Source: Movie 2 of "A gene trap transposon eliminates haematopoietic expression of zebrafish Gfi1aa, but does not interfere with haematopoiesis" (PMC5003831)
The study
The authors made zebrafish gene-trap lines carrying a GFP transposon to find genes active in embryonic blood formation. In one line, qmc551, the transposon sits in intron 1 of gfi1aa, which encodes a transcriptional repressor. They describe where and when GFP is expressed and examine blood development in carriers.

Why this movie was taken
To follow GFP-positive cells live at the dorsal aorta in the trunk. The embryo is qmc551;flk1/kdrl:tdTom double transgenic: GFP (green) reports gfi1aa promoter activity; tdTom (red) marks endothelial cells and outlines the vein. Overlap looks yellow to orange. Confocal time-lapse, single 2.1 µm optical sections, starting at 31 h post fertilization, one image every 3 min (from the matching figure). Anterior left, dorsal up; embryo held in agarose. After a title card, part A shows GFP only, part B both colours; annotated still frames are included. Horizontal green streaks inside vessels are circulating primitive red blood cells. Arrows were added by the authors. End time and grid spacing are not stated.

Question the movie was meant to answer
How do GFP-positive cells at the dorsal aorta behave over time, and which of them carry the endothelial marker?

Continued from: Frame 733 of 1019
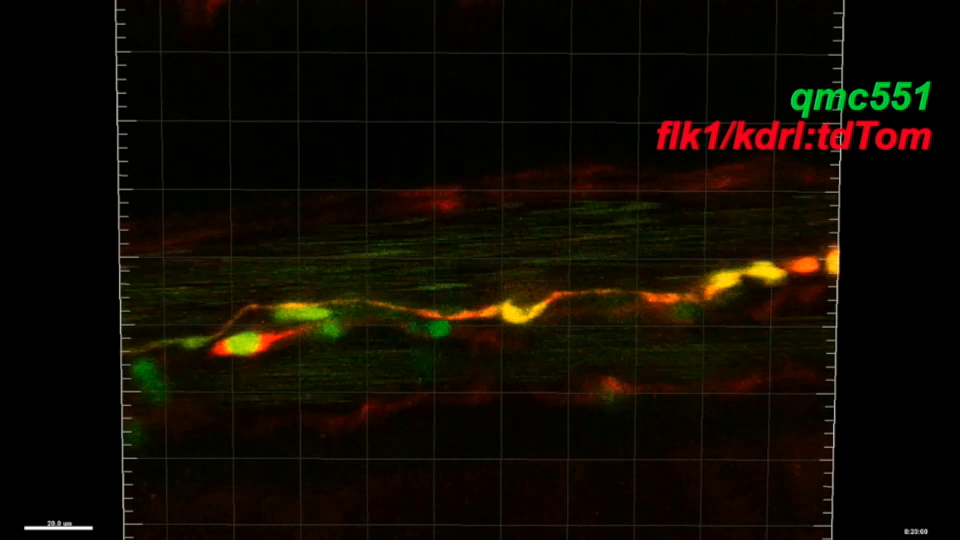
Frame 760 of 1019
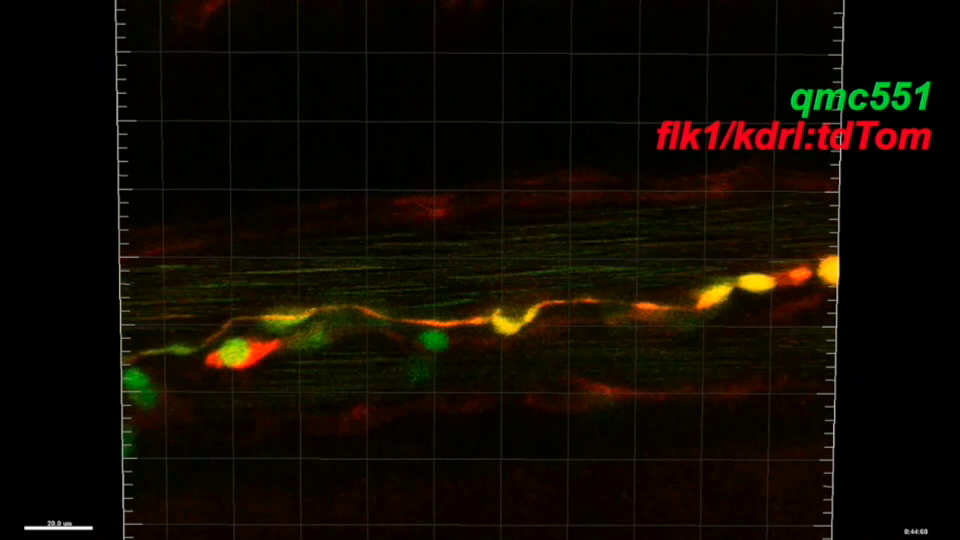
The vein-side space keeps exchanging cells while the haemogenic wall cells stay tethered. Over about 21 min on the clock, a small GFP-positive cell behind the anterior tdTomato-bright cell holds still at first, then moves about 11 µm anteriorly and ventrally in roughly one imaging step, and is gone by the next. Its tdTomato is weak and could be spill from that neighbour, so it is probably a blood cell. The move is in the direction of venous return, so vein entry is plausible, but it may simply have left the section.

The marked cell is again an open cup facing the lumen with tdTomato-positive wall on both arms, so my "blunt wedge" was not steady progress toward release. Tilt or focus could explain it, but so could contraction itself: in other work such cups close in phases of contraction and stabilization with oscillating speed (PMC6105311). The posterior pair now meet at only a narrow contact, consistent with separate rounding. The GFP-only cell that had crawled anteriorly stays round, sinking slightly from the wall, with a dim GFP-positive body below it. The anterior double-labelled cell keeps its round GFP core within a tdTomato-rich outline; besides wrapping, GFP concentrated in one endothelial cell's nucleus could explain this.

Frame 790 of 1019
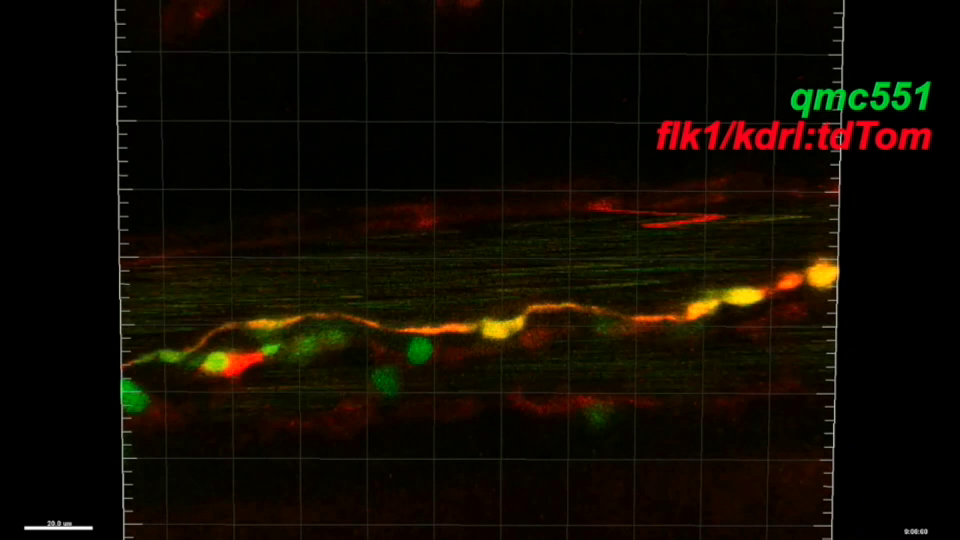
The haemogenic cells still stay in the aortic floor, while GFP-positive blood cells shift beneath them over about 24 min on the clock. The marked cell's cup closes into a thicker wedge with tdTomato-positive wall on both sides; because it has switched between these shapes before, this may be tilt rather than progress. The posterior pair remains plump and attached.

The dim GFP-positive cell deeper in the vein-side space sharpens and shifts anteriorly about 9 µm, roughly twice as far as the round cell above it, so it is probably crawling. Another cell, without clear tdTomato, appears by midway just ventral to the vein and stays.

In the anterior double-labelled cell, the GFP sphere now protrudes beyond the tdTomato-rich body, weakening my nucleus explanation and favouring two apposed cells.

In the final image only, a tdTomato-bright zigzag appears near the aortic roof, possibly an endothelial cell or fragment moving during the scan.

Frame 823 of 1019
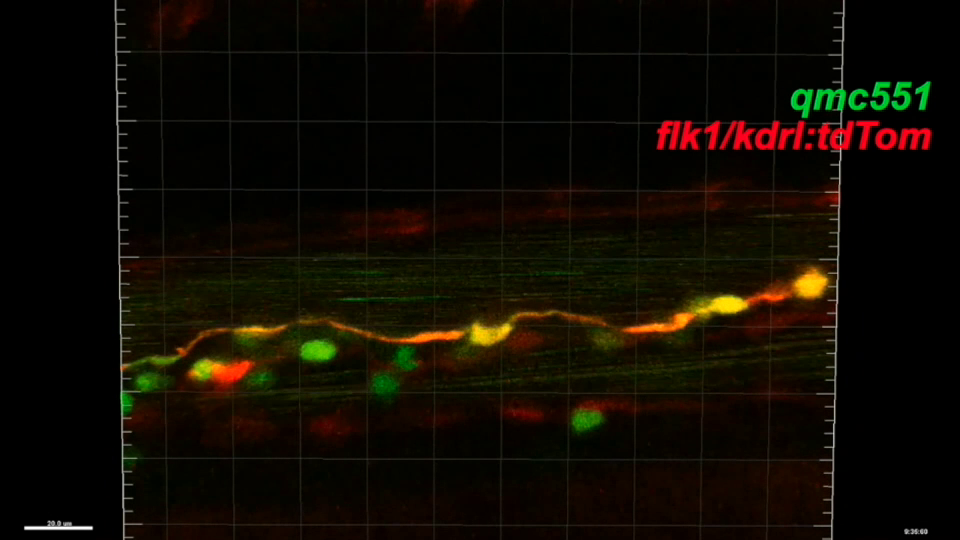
The aortic floor holds onto its haemogenic cells for almost another 30 min on the clock, and their changing profiles do not amount to release. The marked cell reopens from a wedge into a cup, with tdTomato-positive wall still on both sides; tilt, focus or phased contraction could each produce this. In the posterior pair, the anterior partner loses its bulge and becomes a thinner, tdTomato-rich strand while its neighbour stays plump. This weakens my reading of steady, parallel rounding, though the bulge may simply have left the section.

Below the wall, a diffuse GFP-positive cell gathers into a compact oval and shifts several micrometres posteriorly against tissue drift, probably by crawling. Another GFP-positive cell flashes into view behind the anterior tdTomato-bright cell, and soon afterward one appears ahead of it; whether they are the same cell is unclear. The cell ventral to the vein sharpens and stays, fitting a lodged blood cell; its weak tdTomato could come from vein wall in its path.

The tdTomato zigzag vanishes immediately, supporting a briefly passing cell or fragment. The next image catches a GFP-only body drawn out like a dumbbell posteriorly beneath the aorta, probably a cell passing slowly through the vein.

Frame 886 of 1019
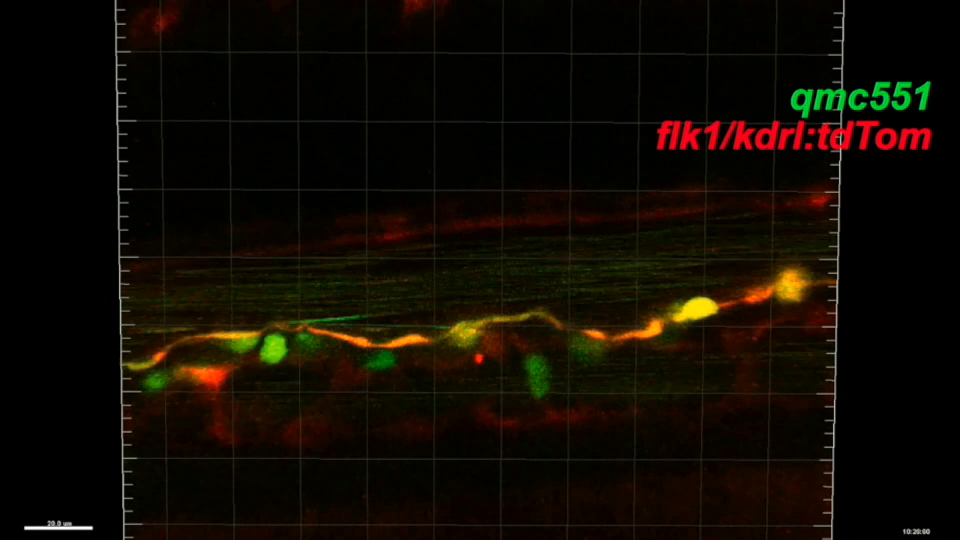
The crossing cell now meets the test set at the end of part A: over about 50 min on the clock, the GFP-positive cell lodged ventral to the vein stays put for the first 25 min, then stretches and moves dorsally about 13 µm into the space beneath the aorta, with little tdTomato once clear of the vein wall. That supports a crawling primitive blood cell, probably myeloid, rather than an aortic product.

The marked haemogenic cell becomes rounder and dimmer and its link to the endothelium ahead thins to a faint thread, but release is not shown. The plump posterior double-positive cell thickens, consistent with continued rounding.

Of the two GFP-only cells anterior to the marked cell, the deeper one elongates, drops ventrally, then shifts about 19 µm headward within one image and vanishes. It shows no tdTomato, so a blood cell rolling away in the vein is plausible; its neighbour stays and flattens. Under the anterior wall, a small GFP-positive bead appears late and fills out into a whole cell that starts to sink from the wall. Its tdTomato is weak, so emergence and arrival from outside the section remain possible.

The anterior tdTomato-bright cell loses the GFP sphere at its side but persists, favouring two apposed cells over one GFP-rich nucleus. A small tdTomato-only body lingers posterior to the marked cell, possibly an endothelial fragment.

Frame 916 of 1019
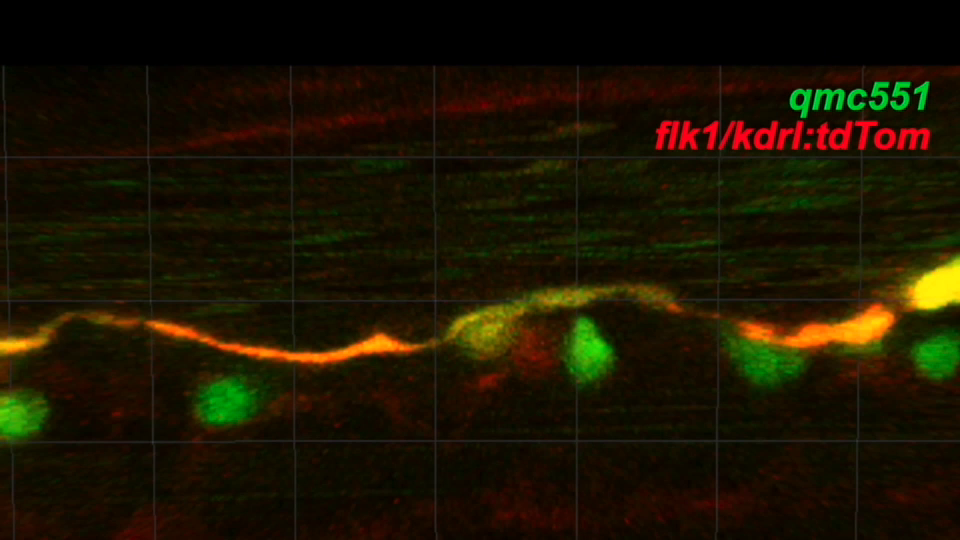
The cell traffic beneath the aorta speeds up, while the haemogenic cells stay in the wall. Over just over 20 min on the clock, the crossing cell climbs about another 6 µm and shifts about 8 µm anteriorly, with much of this in one or two imaging steps. It ends as a teardrop with its tip against the arched, double-positive wall beside the marked cell. Its tdTomato is weak at most, so this is probably a crawling blood cell arriving, although its final picture alone could pass for one budding off.

Further anteriorly, a dim GFP-positive cell sharpens and travels roughly 12 µm ventrally and posteriorly, against tissue drift; the flatter cell it approaches is then lost. Another GFP-only cell appears beneath the plump posterior wall cell within minutes and stays, with no matching change in the wall above.

The final enlarged view shows the marked cell as a rounded, double-positive pouch still continuous with thin endothelium. A neighbouring GFP-positive cell lies flush beneath tdTomato-rich wall, so contact with the wall does not establish aortic origin.

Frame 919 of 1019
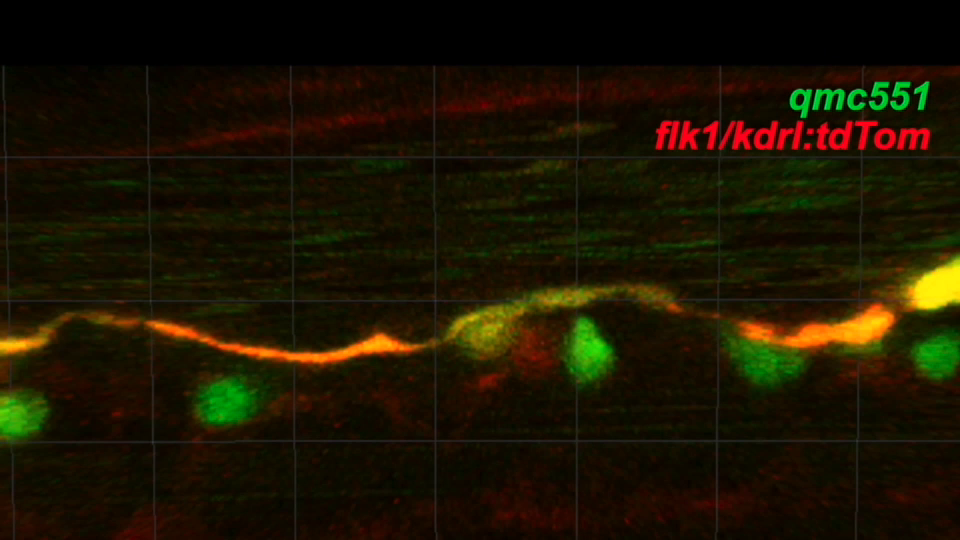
The aortic floor and the blood cells beneath it show no change, because this is the same still image held on screen: even the streaks left by flowing red cells match exactly, so no embryonic time has passed. The stillness therefore says nothing about whether the marked haemogenic cell is stalled or whether the cells below have stopped crawling.

The held view does help place one cell. The more posterior of the two round, GFP-only cells beneath the thin anterior wall is clearly separated from that wall, and a faint tdTomato-positive line curves under its ventral side. That line is probably vein endothelium, which would put this cell between artery and vein rather than in either bloodstream, though a single thin section cannot prove it. It shows no clear tdTomato of its own, which still favours a primitive blood cell over a newly emerged aortic one.

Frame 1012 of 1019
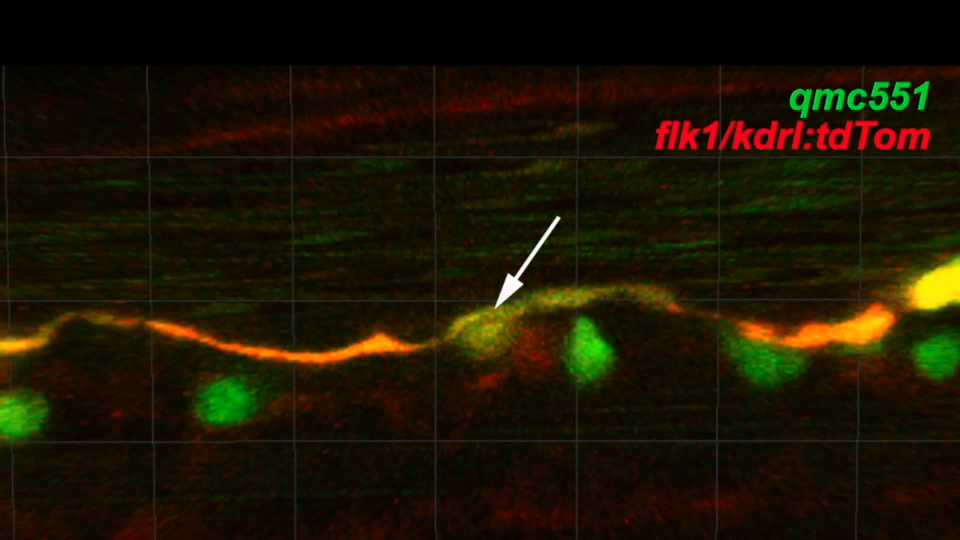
No embryonic time passes here, as the cells and red-cell streaks stay identical, but the held view refines where the marked haemogenic cell stands in its transition. The authors point first to the ventral side of its rounded body and then to the luminal rim above. The body carries both gfi1aa GFP and kdrl:tdTomato, bulging away from the lumen; the rim is a brighter double-positive line running into the arched wall behind, with a very thin link to the endothelium ahead.

Two readings fit. The rim may be the cell's own luminal edge, its margins still joined to neighbours. Or an adjoining endothelial cell may already be sliding over it, sealing the floor as it leaves. I should therefore soften my earlier notes: continuous wall shows that the lumen is closed, not necessarily that this cell is tethered. One thin section without a junction marker cannot decide, so the cell is rounded and late in bending, but its release remains unseen.

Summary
The floor of the dorsal aorta contains haemogenic endothelium. From other work, such cells bend away from the lumen, round up and leave toward the vein while neighbours keep the vessel closed. Parts A and B replay largely the same five hours (clock about 5:50 to 10:50; about 37–42 h post fertilization if it counts from 31 h). The marked cell, positive for gfi1aa GFP and kdrl:tdTomato, changed from a shallow curve to a deep cup by 6:50. For hours it alternated between cup and wedge, through tilt, focus or phased contraction, and it ended as a rounded pouch under continuous wall. Release was never seen; in other work cups took about 5.5 h on average to leave (PMC6105311). More posterior double-positive wall also thickened and bulged, but not in step. Meanwhile GFP-rich cells with weak or no tdTomato lodged, moved and vanished beneath the floor. One stayed ventral to the vein until about 10:00, then crossed to the aorta by about 10:45; many are probably primitive blood cells.

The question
Partly answered. GFP-positive cells behave in two main ways. Wall cells usually carry strong kdrl:tdTomato as well, stay in the aortic floor and slowly bend or round (frames 544–622, 790, 886–1012). Compact cells below come and go or crawl (622, 733, 790, 886–916). Their tdTomato is graded: none in some crawling cells (733, 790), weak to moderate in others (544, 622), where spill from bright GFP or wall may contribute. The split is not absolute: a few separate cells carried both signals clearly, including one crawling beneath the vein (583) and a small one below the wall (694). Endothelial-to-haematopoietic transition is well supported by bending and double labelling, but no cell was followed from wall to free cell in this thin section, and vein entry was suggested rather than shown.

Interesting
1. A cell with little tdTomato crossed from below the vein to the bent wall (886–916). It could be a primitive macrophage or neutrophil attracted to, or assisting, emergence. Movement is fairly certain; identity and purpose are guesses. Add an mpeg1 or mpx reporter, then deplete those cells and count emerging cells.

2. Three cells beneath the floor, one clearly double-positive, each shifted about 11–19 µm headward within one 3-minute image and were gone soon after (694, 760, 886). Headward is the direction of venous return, so they may have been rolling away in the vein; leaving the section by crawling is the alternative. Fast volumetric imaging with a vein-wall marker would decide.

3. A thin double-positive rim covers the rounded marked cell (1012). Neighbours may seal the lumen before release, or the rim may be its own luminal edge. I cannot tell which. Fast imaging with a junction reporter and single-cell membrane labelling would decide.

4. Below the anterior wall, a GFP-rich cell sat beside a tdTomato-rich cell for about four hours (544–823), then was lost while its partner stayed (886). Endothelium may briefly hold blood cells here. Two apposed cells are likely; a holding role is speculative. Use nuclear and membrane markers in three dimensions, and compare contact times with chance.

